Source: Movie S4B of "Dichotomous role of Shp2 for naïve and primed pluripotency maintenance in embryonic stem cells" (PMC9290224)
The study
The authors deplete or chemically inhibit Shp2 (gene Ptpn11) in mouse embryonic stem cells and compare the cells in culture media supporting two pluripotent states, naïve (LIF plus two inhibitors) and primed (bFGF/Activin).

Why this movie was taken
It is one arm of a competition assay. Wild-type (WT) and stable Shp2-knockdown (KD) OG2 cells were mixed 1:1 and grown together in primed medium with bFGF/Activin; a companion movie shows the naïve medium. All cells carry GFP driven by an Oct4 promoter lacking its proximal enhancer, a reporter of the naïve state. Only WT cells were pre-labelled, with the CellTrace Far Red dye (shown red), so WT cells carry red and green and KD cells green only. Single merged fluorescence panel, one image per hour, printed clock from 0 to 67 h. Scale bar 500 µm.

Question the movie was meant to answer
How do WT and KD cells fare relative to each other when they share the same dish in primed medium?

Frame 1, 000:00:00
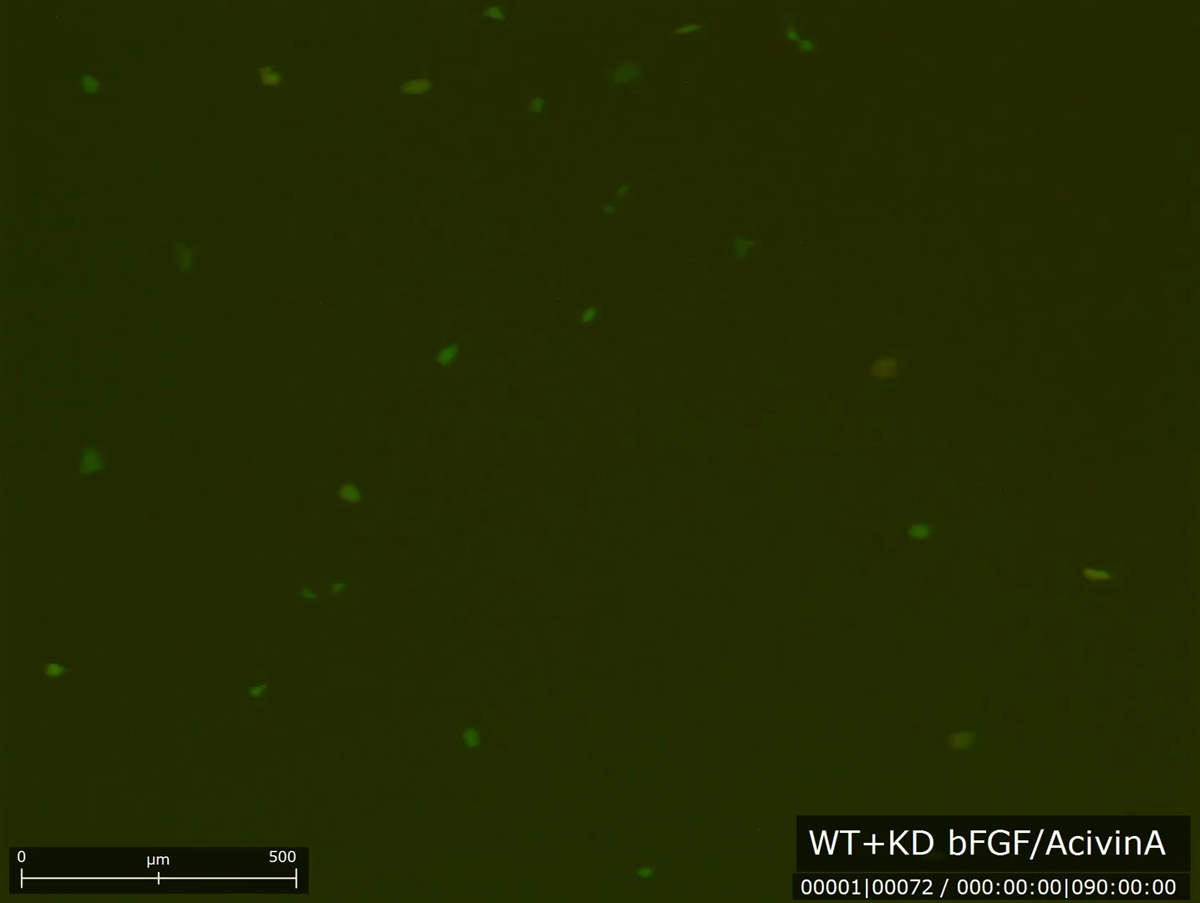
Mouse embryonic stem cells, single or in small clumps, have just begun sharing a dish whose medium pushes them out of naïve pluripotency. In naïve cells, LIF–STAT3 signalling and blocked ERK signalling keep Oct4's distal enhancer active, and this reporter, lacking the proximal enhancer, reads that state as GFP. Here bFGF activates RAS–ERK while Activin acts through SMAD2/3, together favouring the primed state. In mouse ES cells lacking Shp2, bFGF- and LIF-driven ERK activation is blunted, STAT3 phosphorylation is raised and proliferation is slower (PMC2655646), so KD cells would be expected to resist this transition and perhaps keep GFP longer. Whether that helps or hinders them beside WT neighbours is the question.

About two dozen groups are visible, some rounded and some elongated, mostly 20–40 µm across and well separated, so early competition would more likely reflect survival and division than crowding. GFP varies between cells but is still present in all, as expected soon after naïve culture. About eight groups carry clear CellTrace and about four more a faint signal, so nearly half may be WT, compatible with the 1:1 mix; the genotype of faintly labelled groups is provisional. CellTrace should halve at each division, so later loss of dye alone will not prove loss of WT cells.

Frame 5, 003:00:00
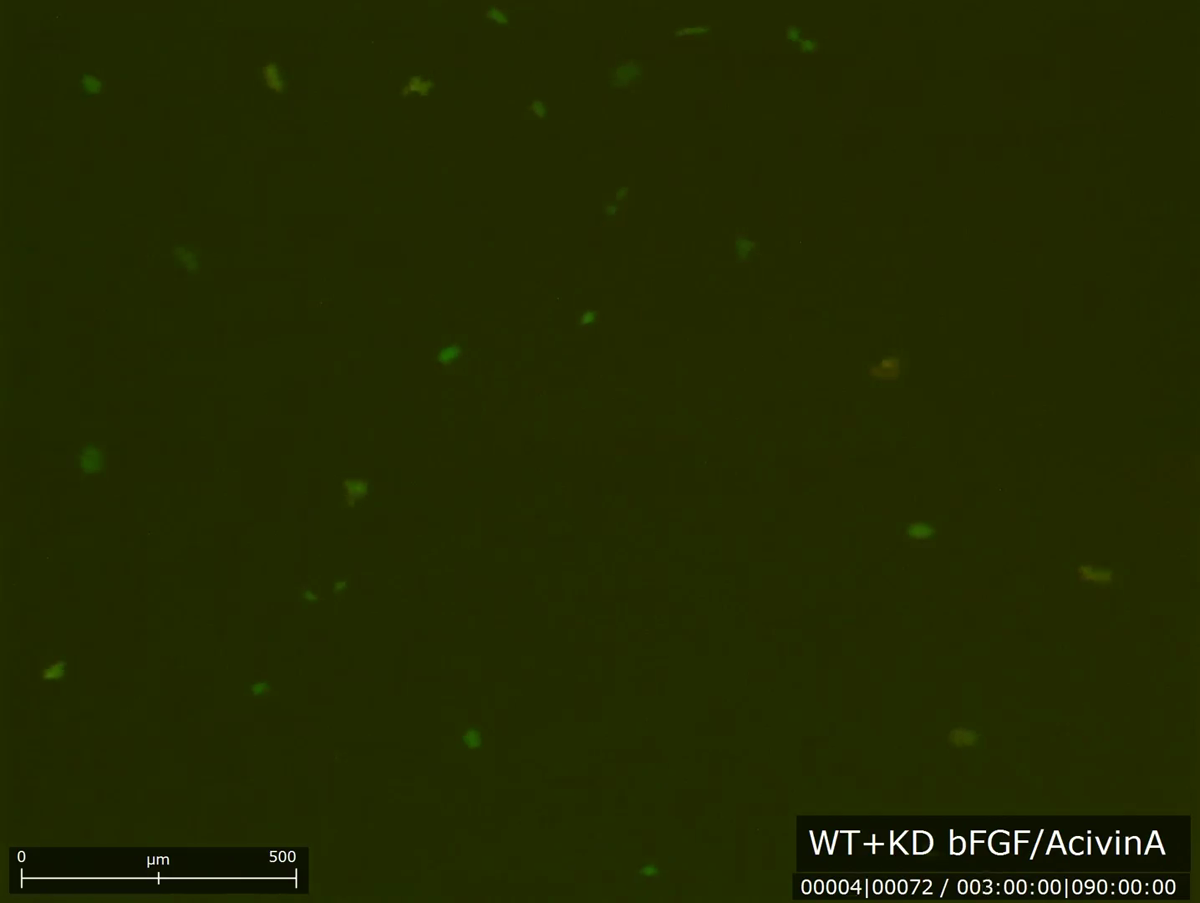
WT and KD cells are holding their ground without a visible winner. Every founder group persists from hour to hour with no clear death, and none has obviously multiplied. By the scale bar most WT groups span about 30–45 µm, rather large for typical single mouse ES cells, so many founders are probably clumps of a few cells.

Several CellTrace-bearing WT groups remodel most: one elongates within the first hour, and by 3 h a neighbour has become lobed and another has put out a short, dye-bearing extension. Most GFP-only groups merely shift or round slightly. WT cells may be adhering and spreading faster, as intact Shp2 signalling to ERK and focal adhesions could allow, but rounding for mitosis or cells rearranging within a clump would look similar.

GFP has not clearly fallen in either population. Stable GFP lasts about a day, so the enhancer could already be quieting unseen.

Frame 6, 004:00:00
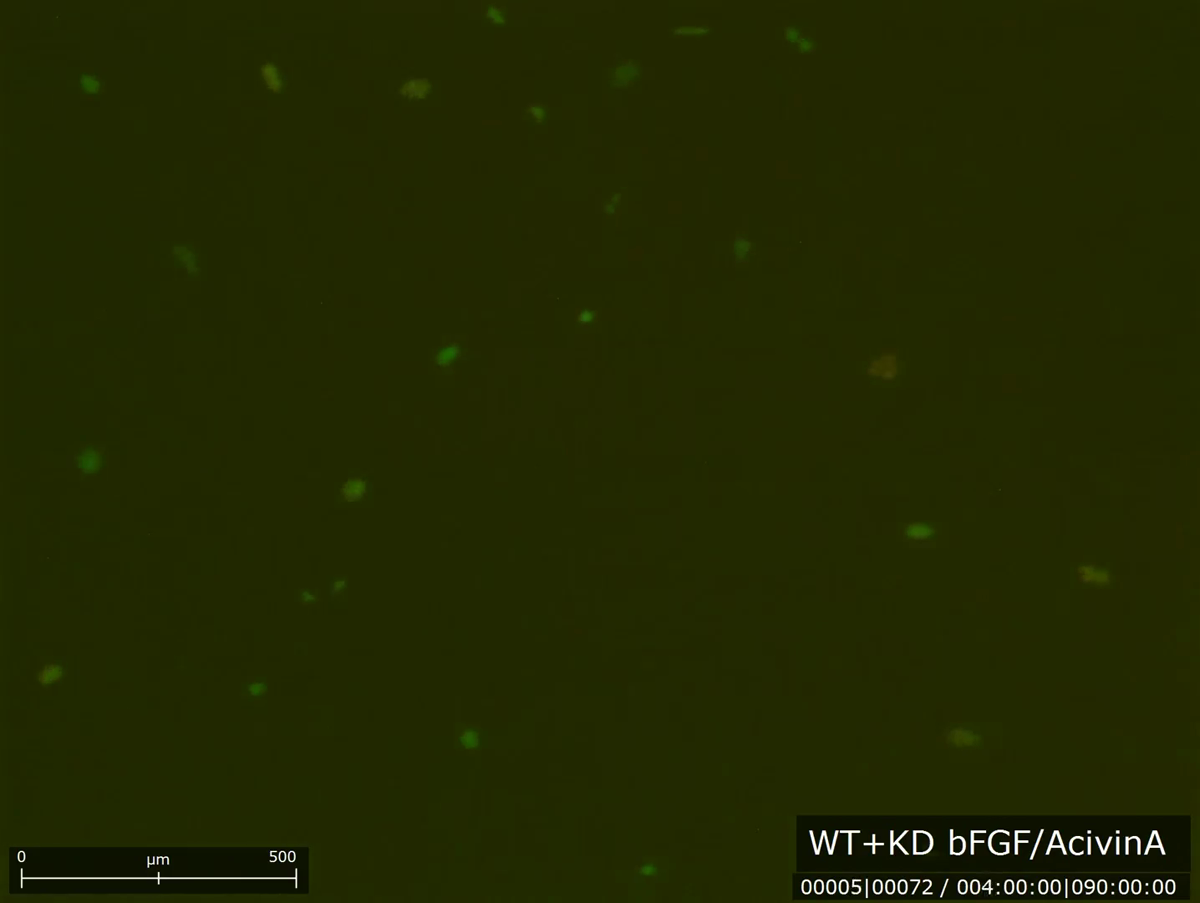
Several WT groups pull back into compact shapes within this hour. The lobed CellTrace-bearing group becomes a smoother oval, a second irregular one also rounds up, and the short extension seen at 3 h has been withdrawn. This weakens my earlier suggestion that WT cells were adhering and spreading faster: the protrusions look transient, more like cells probing a new substrate and then being drawn back by actomyosin tension and E-cadherin contacts. Rounding for division is possible, but no daughter cells have separated.

Two small GFP-only cells, presumably KD, close most of the gap between them, from roughly 40 µm to near contact. KD cells therefore seem able to move, and groups may grow by cells joining as well as by dividing, so later group size will not be a pure measure of proliferation.

No group is lost, and GFP is not clearly lower in either population, so neither has gained an advantage.

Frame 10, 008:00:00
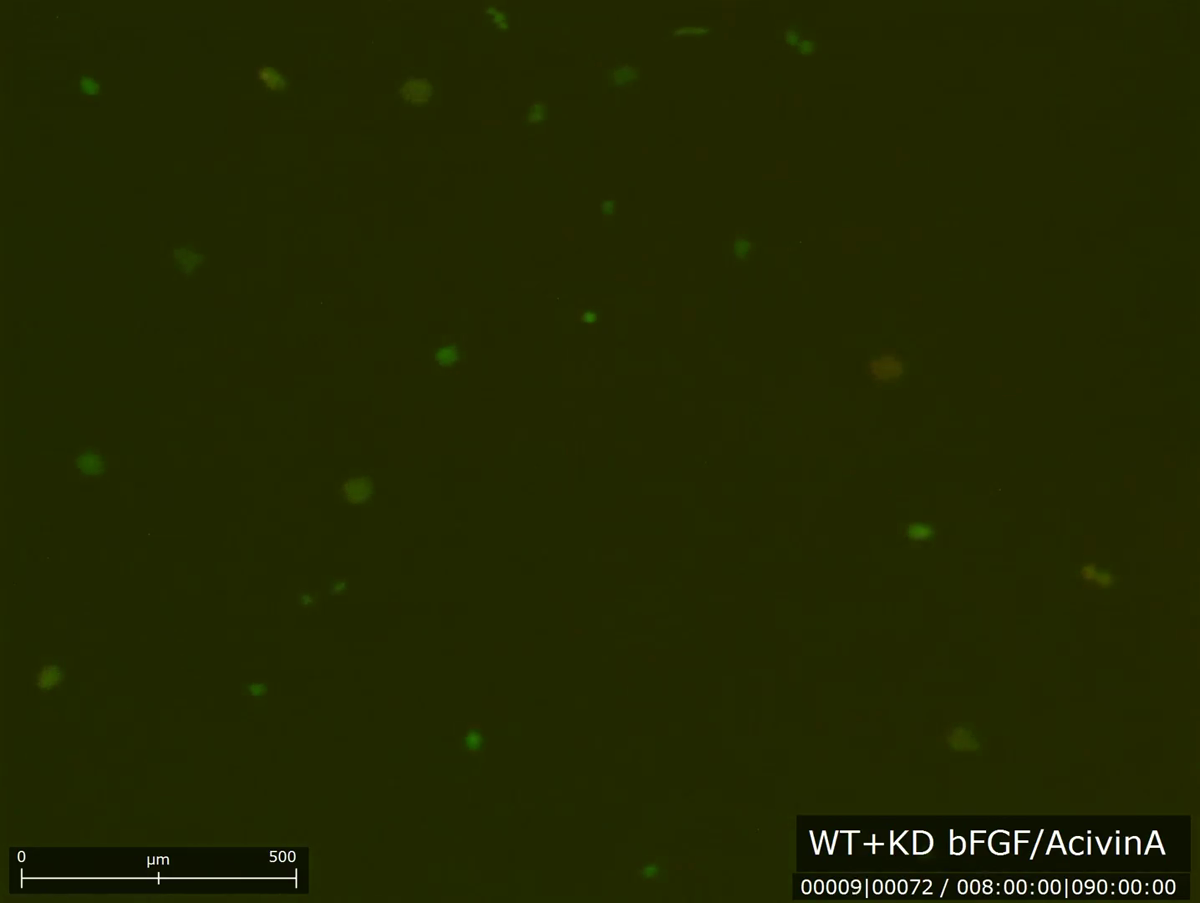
Several groups are compacting and beginning to enlarge, most clearly among those carrying CellTrace. The weakly labelled, probably WT group left of centre broadens from about 40 to nearly 50 µm across, and another WT group fills out from an irregular patch into a rounder one. This fits cells dividing while E-cadherin contacts hold daughters together, though flattening would also widen a group. One WT group instead resolves into two touching lobes, possibly daughters, but it was already irregular at 4 h.

Groups with little or no dye vary more. One near the upper edge lengthens into a chain of small lobes, but it carries a trace of CellTrace and may be WT. The close pair noted at 4 h, which is clearly GFP-only and presumably KD, stretches slightly by 7 h, then becomes a single compact body by 8 h. That could be two cells joining or one extended cell contracting. Some other GFP-only groups also enlarge modestly, so KD growth is not blocked.

No group has disappeared and GFP persists, so any WT lead is slight.

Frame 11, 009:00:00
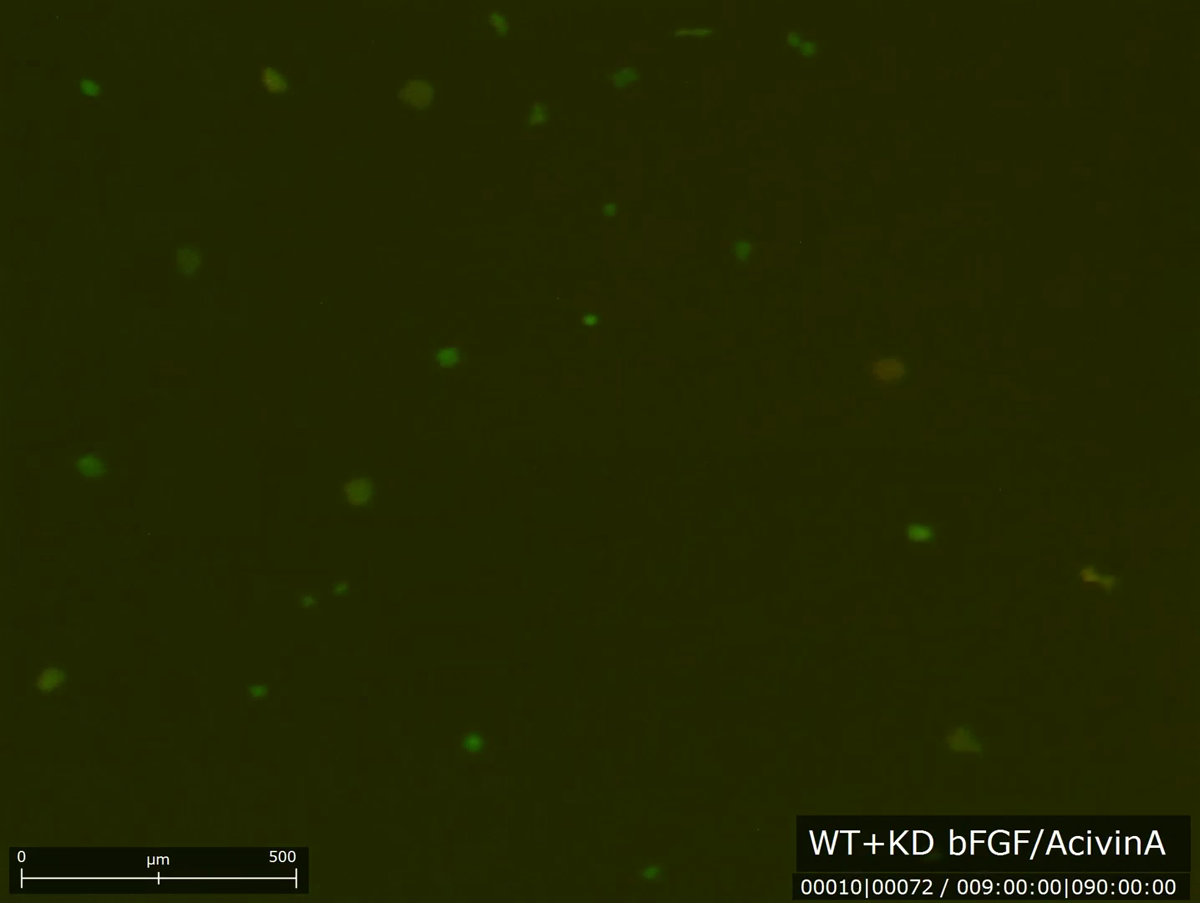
Cells are mostly remodelling this hour, with little net growth in either genotype. The two-lobed, CellTrace-bearing WT group near the right edge loses its smooth, rounded lobes and becomes angular, with a thin waist and short extensions. Daughters re-attaching after division would look like this, as mitotic cells round up and then respread through integrin adhesions and actin-driven protrusion. Two neighbouring cells spreading without dividing would look the same, and the lobes have not separated. The WT group toward the lower right also becomes more pointed, while another near the top stays compact.

Two weakly labelled groups also change shape: the small lobed chain near the upper edge contracts into one oblong body, so its earlier lengthening was transient, and a dim, irregular group on the left draws into a smoother oval, probably through cortical tension and cell–cell adhesion. Both carry a trace of dye and may be WT. Clearly GFP-only, presumably KD, groups hold nearly the same outline and area, except a dim one near the top that narrows slightly.

No group disappears and GFP is not clearly lower, so neither genotype gains ground.

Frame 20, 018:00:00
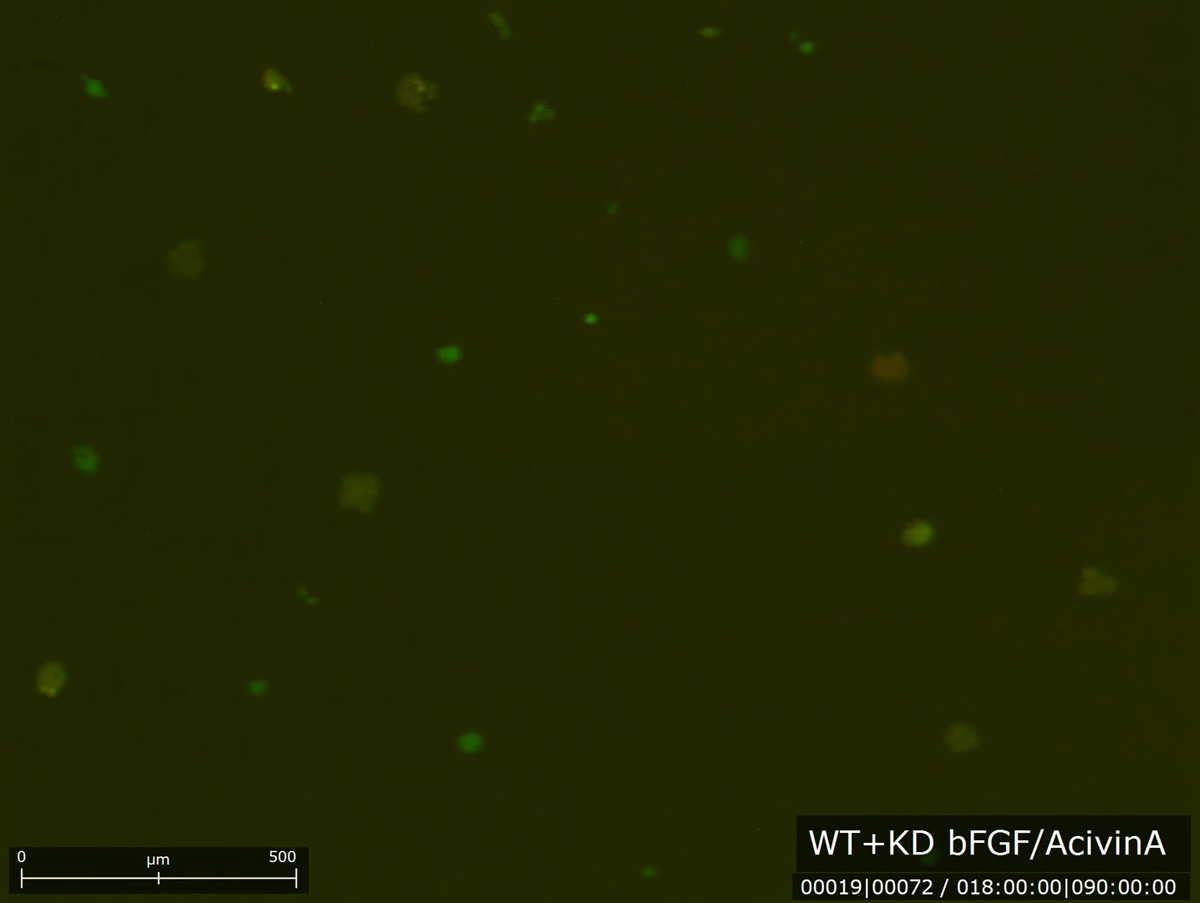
The dish begins to tilt toward WT, through larger WT colonies and the first clear loss of a GFP-only, presumably KD, group. The WT group left of centre widens gradually from about 50 to 70–75 µm and becomes lobed, while the waisted one near the right edge fills out. Division with spreading is likely, though flattening alone could also widen them. A bright spot appears in the left-of-centre colony and is gone an hour later, perhaps a cell rounding for mitosis.

One of the broader but dimmer GFP-only groups, near the top, shrinks from about 12 h and is gone by 15 h, so initial size did not protect it. In the loose pair lower left, one partner separates into two small bodies, while the other vanishes abruptly between 17 and 18 h. That is too fast for promoter silencing given stable GFP, so death or detachment fits better; this pair carries a slight dye-like signal, so its genotype is uncertain. Other GFP-only groups persist, some slightly bigger.

One compact group on the right and a dim one at upper left now show clear dye-like signal. Their GFP has risen too, so falling GFP is not unmasking dye. A dye that only dilutes should not gain total signal, so the label marks these groups as WT but cannot be read as dye content.

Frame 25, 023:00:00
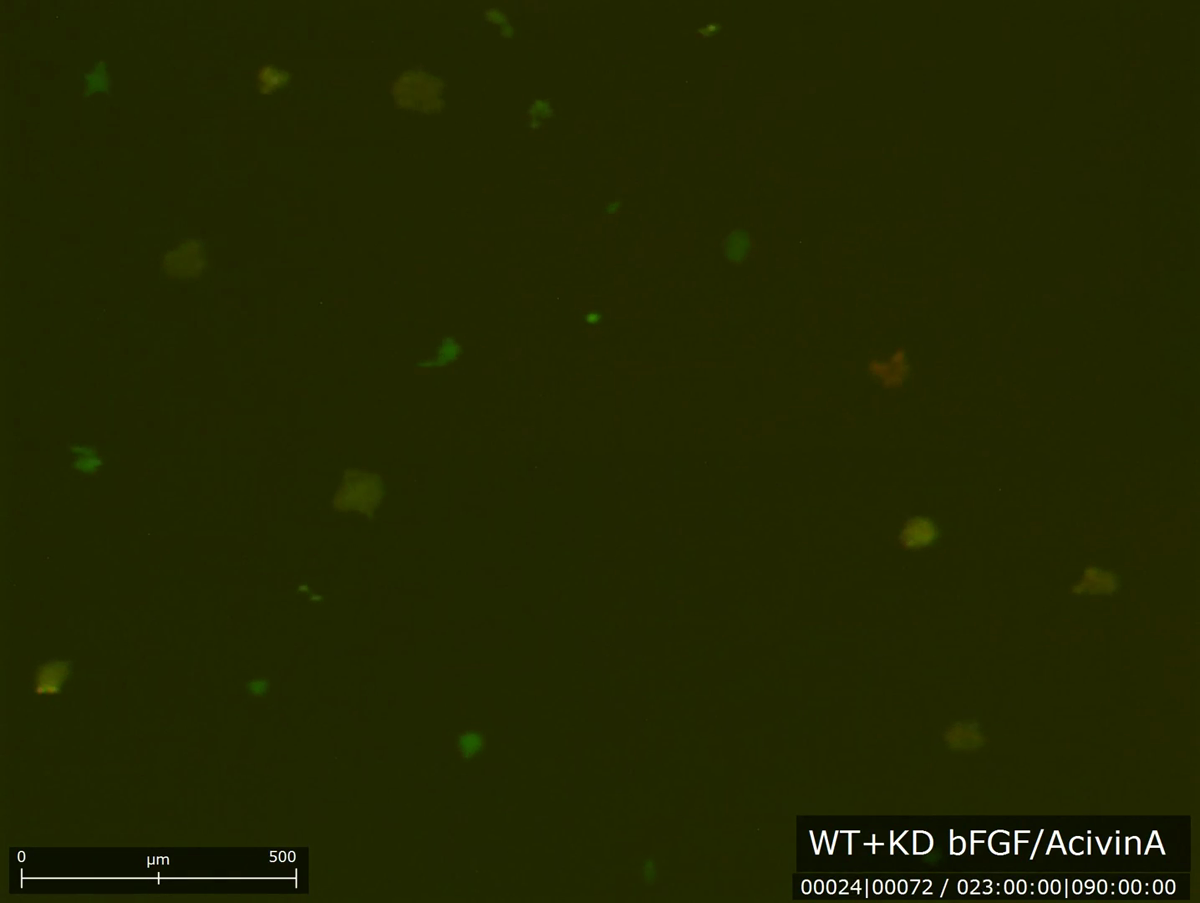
WT cells extend their lead, mostly by expanding as colonies. The WT colony left of centre widens from about 80 to 90 µm, and the one near the top fills its ragged gaps to become a smooth disc about 95 µm across. Division with flattening and E-cadherin-mediated cohesion probably accounts for this. The most dye-rich WT group barely grows but turns from compact to lobed and angular late in the interval, so expansion is uneven.

GFP-only, presumably KD, cells remodel more than they grow. One sends out an extension from 21 h that reaches some 40 µm, and the upper-left group becomes star-shaped. KD cells can therefore still adhere and spread; poor survival or proliferation looks likelier as their handicap. Another near the top dims at 21 h and is gone by 22 h, again suggesting death or detachment.

The spread upper-left group looks dimmer, but thinning could explain that as well as enhancer silencing.

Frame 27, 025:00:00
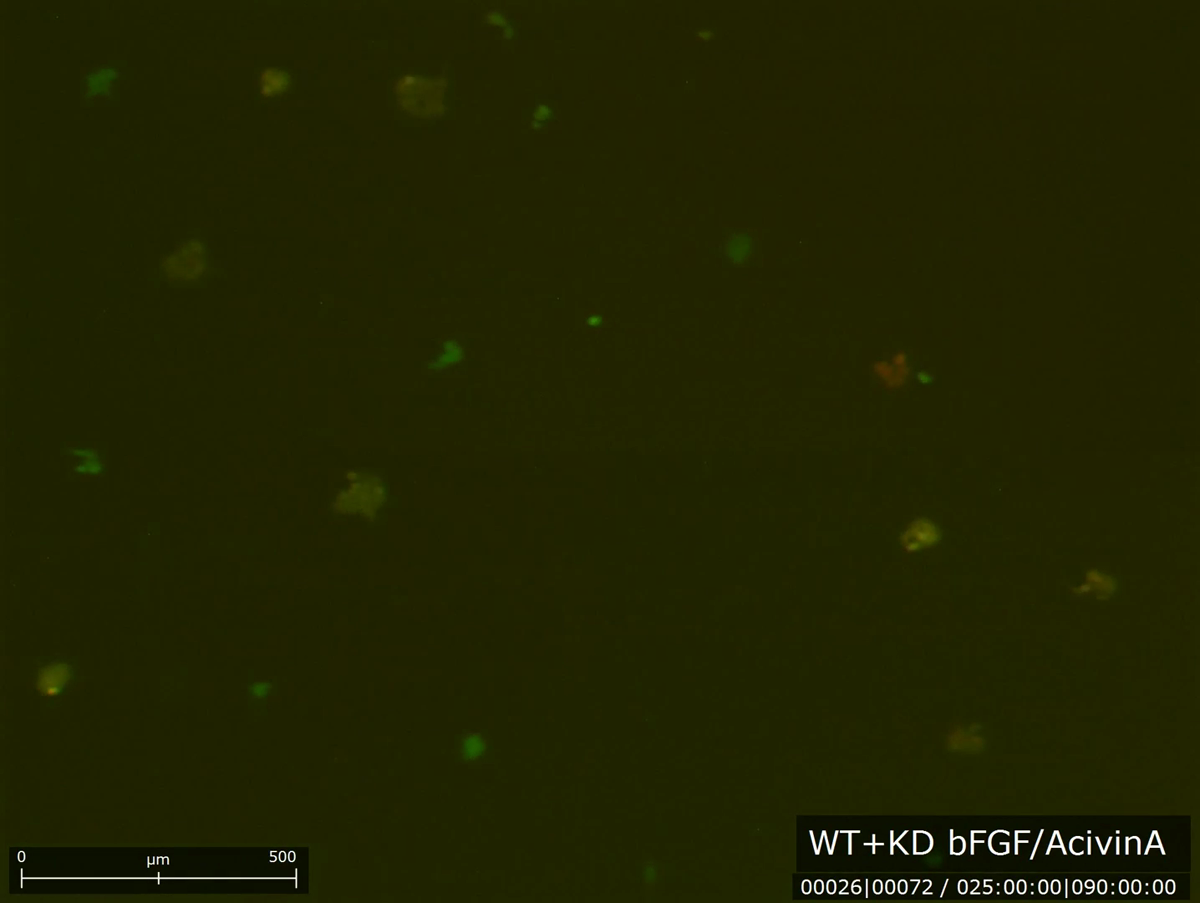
Small, loosely attached cells drop out together, apparently after a disturbance, and not all of them are KD. The two small bodies left from the lower-left pair and a faint GFP-only cell above the middle of the field, presumably KD, all vanish between 23 and 24 h, although their signal was steady beforehand. In the same hour the field jumps slightly and a small, mainly GFP-bright body appears beside the most dye-rich WT group. Simultaneous loss and arrival in separate places suggest that a shared disturbance, perhaps a medium change, lifted weakly adherent cells and resettled one. Poor adhesion or prior death would make cells vulnerable. The lower-left bodies carried a dye-like signal, as does the small body near the upper edge that shrinks, so probably WT cells were also affected.

The losses lie about 150–200 µm from large WT colonies, so direct contact killing is unlikely. The new body is still there at 25 h, so it may be a living cell that settled. The surviving KD cell or clump with the long extension partly withdraws it.

WT colonies persist with little net growth. Several show small bright spots at 25 h, which could be rounded mitotic cells or dying ones.

